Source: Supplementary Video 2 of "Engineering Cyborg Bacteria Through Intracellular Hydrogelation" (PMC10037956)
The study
The authors infuse bacteria with PEG-diacrylate monomer and a photoinitiator by one freeze-thaw cycle, wash them, crosslink the polymer inside the cells with UV-A light, and treat with carbenicillin to remove cells that were not hydrogelated. They call the product Cyborg Cells and compare their properties with those of untreated bacteria.

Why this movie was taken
It is one of four real-time recordings of Cyborg and untreated E. coli, strains BL21(DE3) and MG1655. This one is Cyborg BL21(DE3). Single greyscale panel, apparently transmitted light, with no colour marker visible. The file has 100 frames; the paper says individual cells were followed across 100 frames, about 5 s (roughly 0.05 s per frame). No clock is printed. The white scale bar is unlabelled; the related figure uses 5 µm, so that value is likely but not confirmed.

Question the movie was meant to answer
What movement, if any, do individual hydrogelated bacteria show over a few seconds, and how does it compare with untreated cells?

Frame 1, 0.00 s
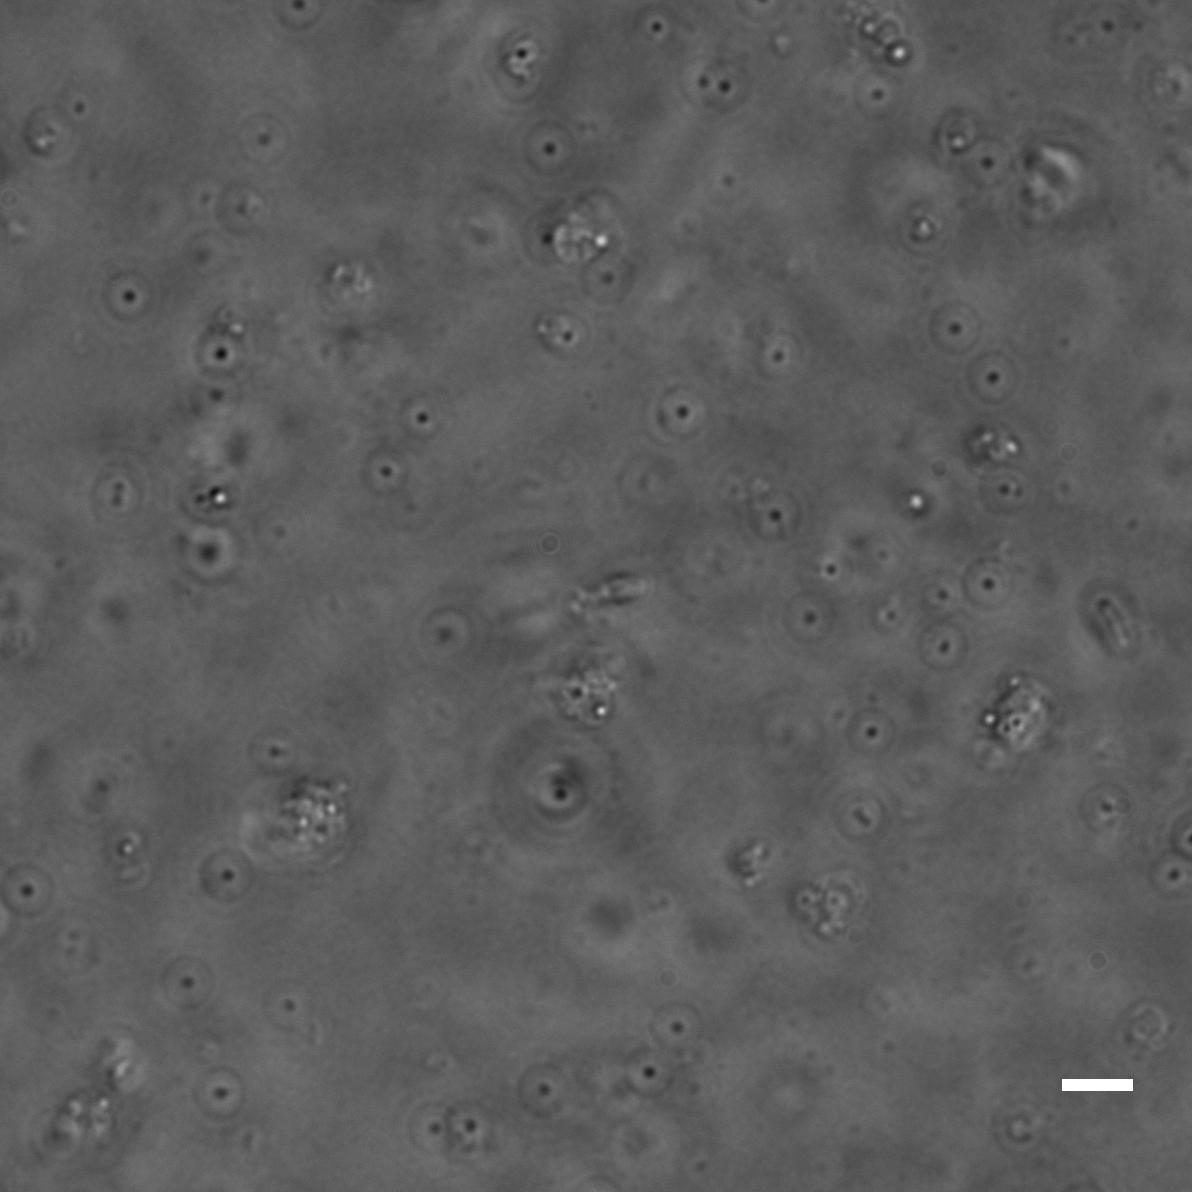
The system is a suspension of *E. coli* BL21(DE3) whose cytoplasm has been threaded with a crosslinked PEG-diacrylate network. According to the study, this leaves cells that cannot divide but keep some metabolism and protein synthesis. Ordinary swimming in *E. coli* depends on flagellar motors in the envelope, driven by protons flowing through an energized membrane. An internal gel could leave such motors intact, but freeze-thaw could damage the membrane that powers them. BL21-type strains are also generally reported to lack functional flagella, so absence of swimming here would not by itself implicate the gel.

The recording asks whether cells propel themselves or only jostle thermally. Active swimmers typically cover about 20 µm/s in directed runs, whereas a free cell this size should wander a few micrometres in 5 s, without persistent direction.

Most objects at the start are compact dark cores about 0.7 µm wide, with diffraction rings. They share one focal level, so many probably lie at a glass surface; blurred bodies lie above or below it. A core could be a cell seen end-on, but it is narrower than the few recognisable rods, so small debris is at least as likely. Granular clusters several micrometres across probably combine cells and debris. Similar clusters occur in the study's untreated BL21(DE3) suspension, so they need not be lysis products of carbenicillin. One still frame cannot reveal movement or viability.

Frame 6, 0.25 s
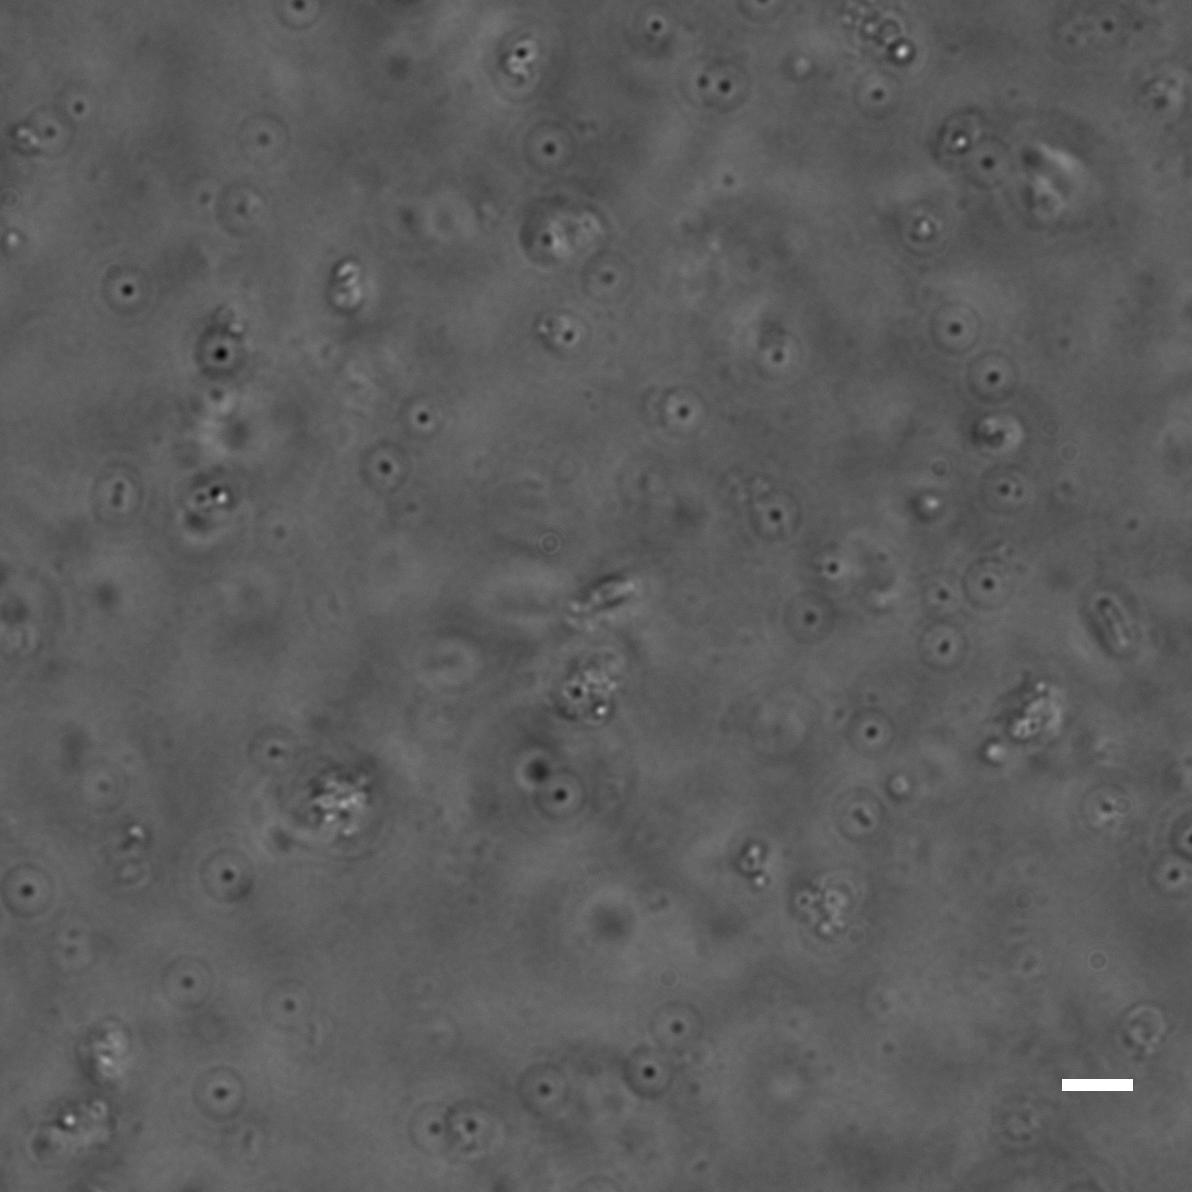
The suspension splits into held and free objects. Most compact cores and the rod lying flat stay in place within a small fraction of a micrometre, so they are probably stuck to the glass. The study's other recordings do not share most of these core positions, which argues against stationary dirt in the optics.

The free objects jostle, turn and shift focus in unrelated directions. One dark body slides roughly 2 µm away from a stationary core, another moves a similar distance toward a fixed cluster, and a third fades out of focus. A tilted rod pivots slightly, and a large granular clump also shifts about 2 µm, so uniform flow is unlikely.

These steps exceed thermal expectation at the nominal timing, especially for the clump. A longer true frame interval, a different scale, or local fluid stirring could explain that. Because the clump moves as far as single bodies, the displacement alone is not evidence of flagellar swimming, and no cell makes a sustained run.

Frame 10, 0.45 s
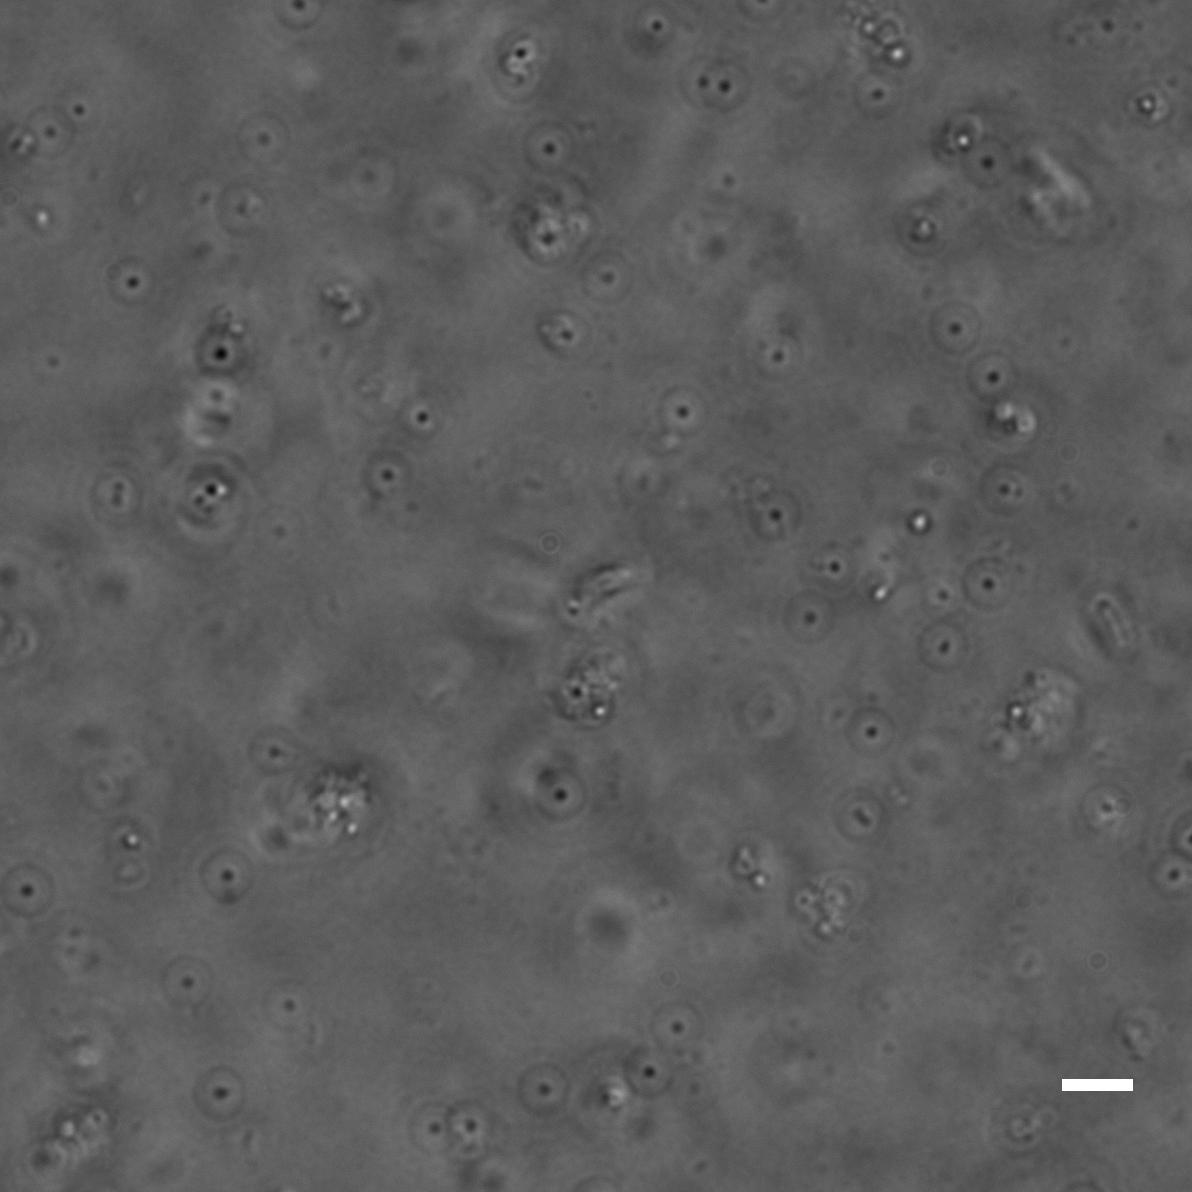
The free bodies keep tumbling and jostling without any sustained run, the behaviour expected of particles driven passively by the surrounding water. Two isolated cores creep only about 0.6-0.7 µm, in roughly opposite directions, while neighbouring cores hold still. Their steps are only a fraction of those of the dark body in the same water, so these two are probably loosely held rather than fully free or firmly stuck. Their movement needs no more than thermal agitation.

A dark body beside a stationary core moves back toward it and fades, reversing rather than continuing. Small granular aggregates turn and shift about 1 µm, and the tilted rod pivots in place. Small bright bodies come into focus elsewhere, showing movement through the fluid depth. One shifts nearly 3 µm, if it is the same object, so timing or local stirring remains uncertain. None of this separates an effect of the gel from the parent strain's probable lack of flagella.

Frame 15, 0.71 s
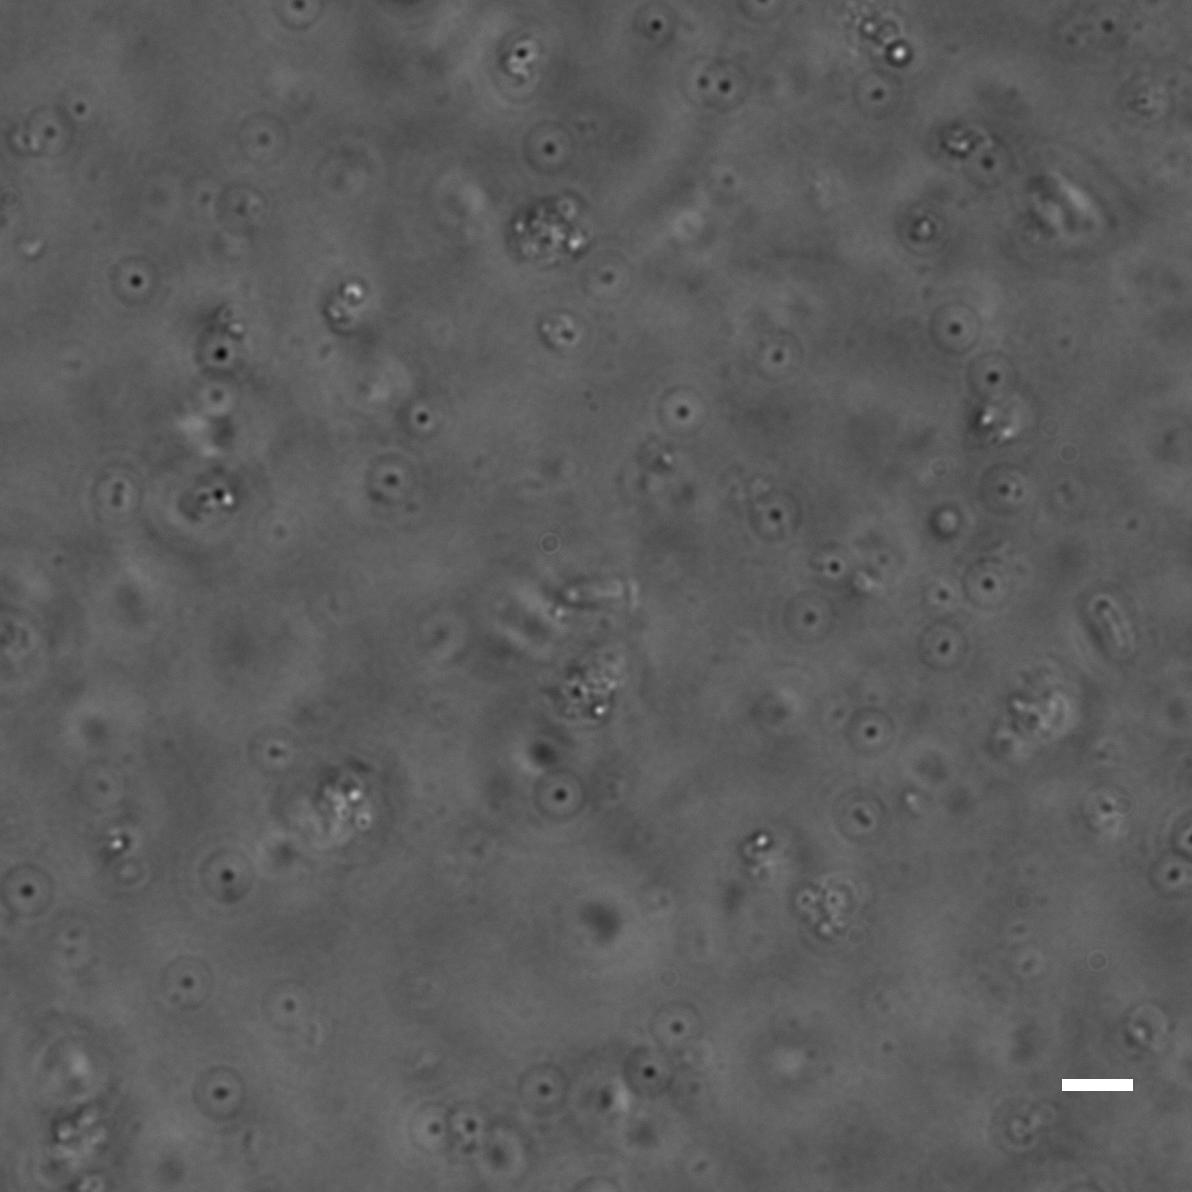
The free bacteria keep reorienting as water buffets them, and none swims. The tilted rod swings roughly 25° within about 0.1 s, then changes angle only slowly. Its end beside a small attached particle moves about 1 µm or less, so it may be loosely anchored there. A motor-driven tethered cell would usually keep rotating; this one nearly stops. The swing is fast for thermal rotation of a free rod several micrometres long, so the doubts about timing or local stirring remain.

A small bright body briefly lengthens into a two-lobed shape about 2 µm long, then becomes compact again and defocuses about 2 µm from its start. It probably tumbled end over end. Its lobes are only about 0.4 µm thick, much thinner than the rod, so it is more likely a joined pair of small particles than a bacterium like its neighbours. Small debris can therefore also look like a compact core.

The dark body that had returned to its stationary neighbour moves away again by about 2 µm: back-and-forth wandering, not a run. Granular clumps also turn, while the flat rod and most cores stay put, probably stuck to glass.

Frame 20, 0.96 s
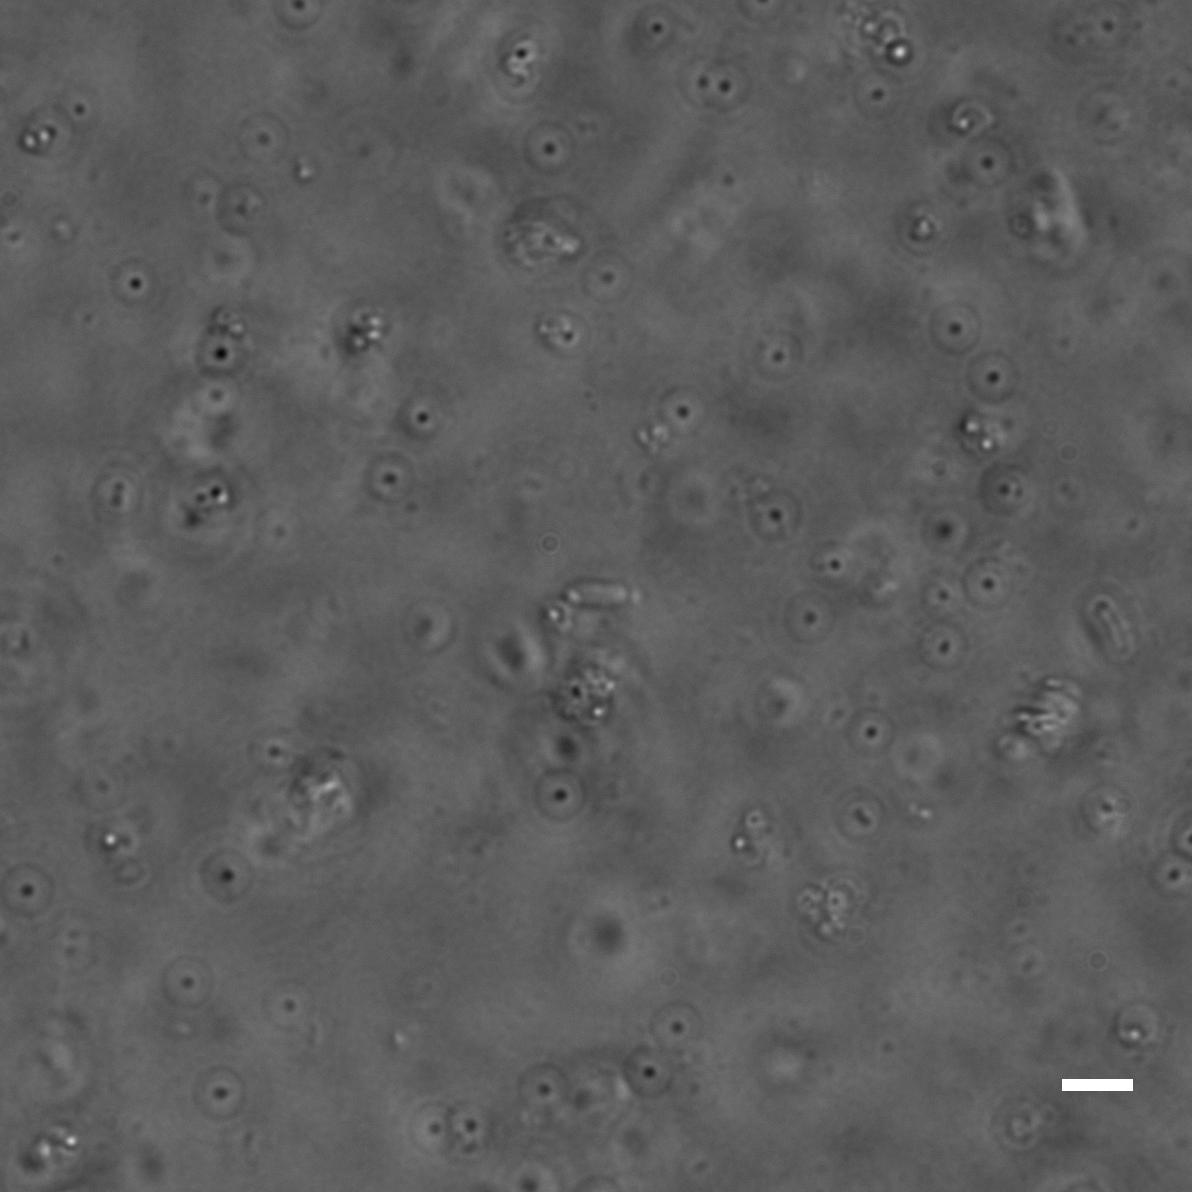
The free bacteria and aggregates go on turning and wandering, and no cell swims. A defocused, elongated shape beside the tilted rod shrinks to a compact dark body by 0.81 s, then lengthens again, probably a bacterium tipping toward end-on and back. The rod itself rocks only slightly, its end still beside the small particle. This fits a loose anchor, with no continuous rotation to suggest a working motor.

A dark body near a stationary core moves about 1.5 µm sideways within 0.1 s, then stalls. A granular cluster travels about 2 µm, mostly by 0.86 s, while a larger clump turns and shifts in another direction. Neighbouring cores stay put, ruling out stage drift.

A free cluster a few micrometres wide should diffuse only about 0.3-0.4 µm in 0.25 s. Rotation and refocusing may inflate the apparent shift, but the mismatch strengthens the case for longer real frame intervals or local stirring. Passive movement of these aggregates says nothing about whether their cells are metabolically active.

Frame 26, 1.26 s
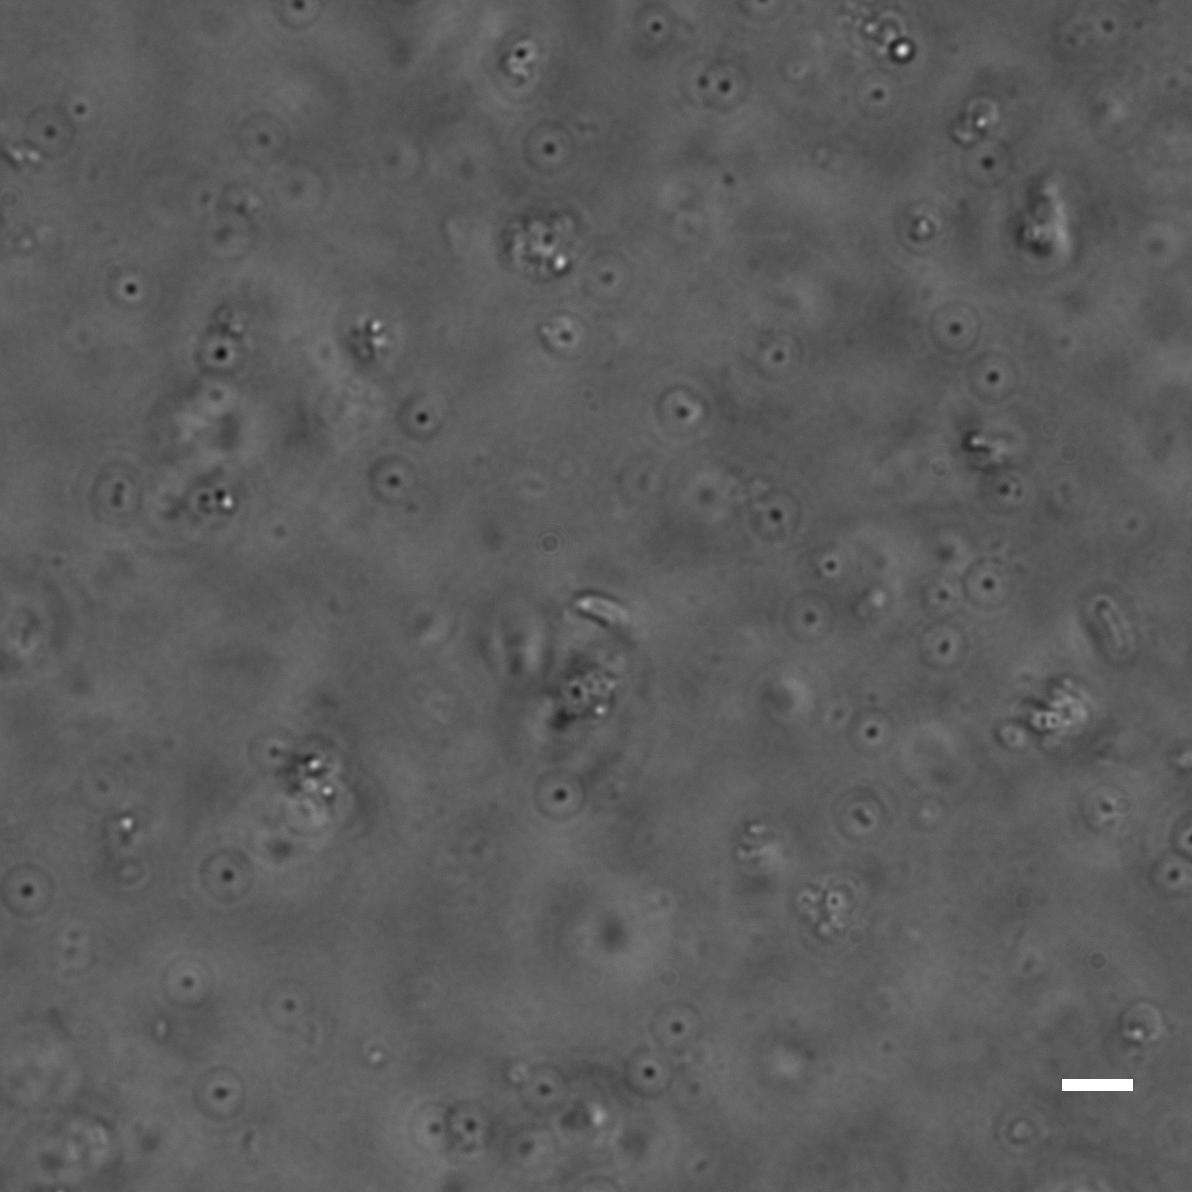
The free bacteria keep flipping and wandering without a run, as expected of passively driven bodies. The defocused bacterium beside the tilted rod again tips end-on, becoming a compact dark core at 1.11 s, then lengthens with its long axis turned to a new direction. Its last end-on view came about 0.3 s earlier. Two passes are too few to establish regular rotation, so a working motor is neither shown nor strictly excluded.

The tilted rod turns by about 20° and one end fades, so it is probably tipping through the focal plane; that could also explain its bowed look. The small particle at its end is no longer visible by 1.21 s while the rod stays, so my proposed anchor there is doubtful.

A dark body moves about 2 µm to a neighbouring cluster, and a small aggregate drifts a similar distance to overlap a stationary core. Aggregates travelling as far as single bodies still points to shared passive forcing or uncertain timing, not propulsion.

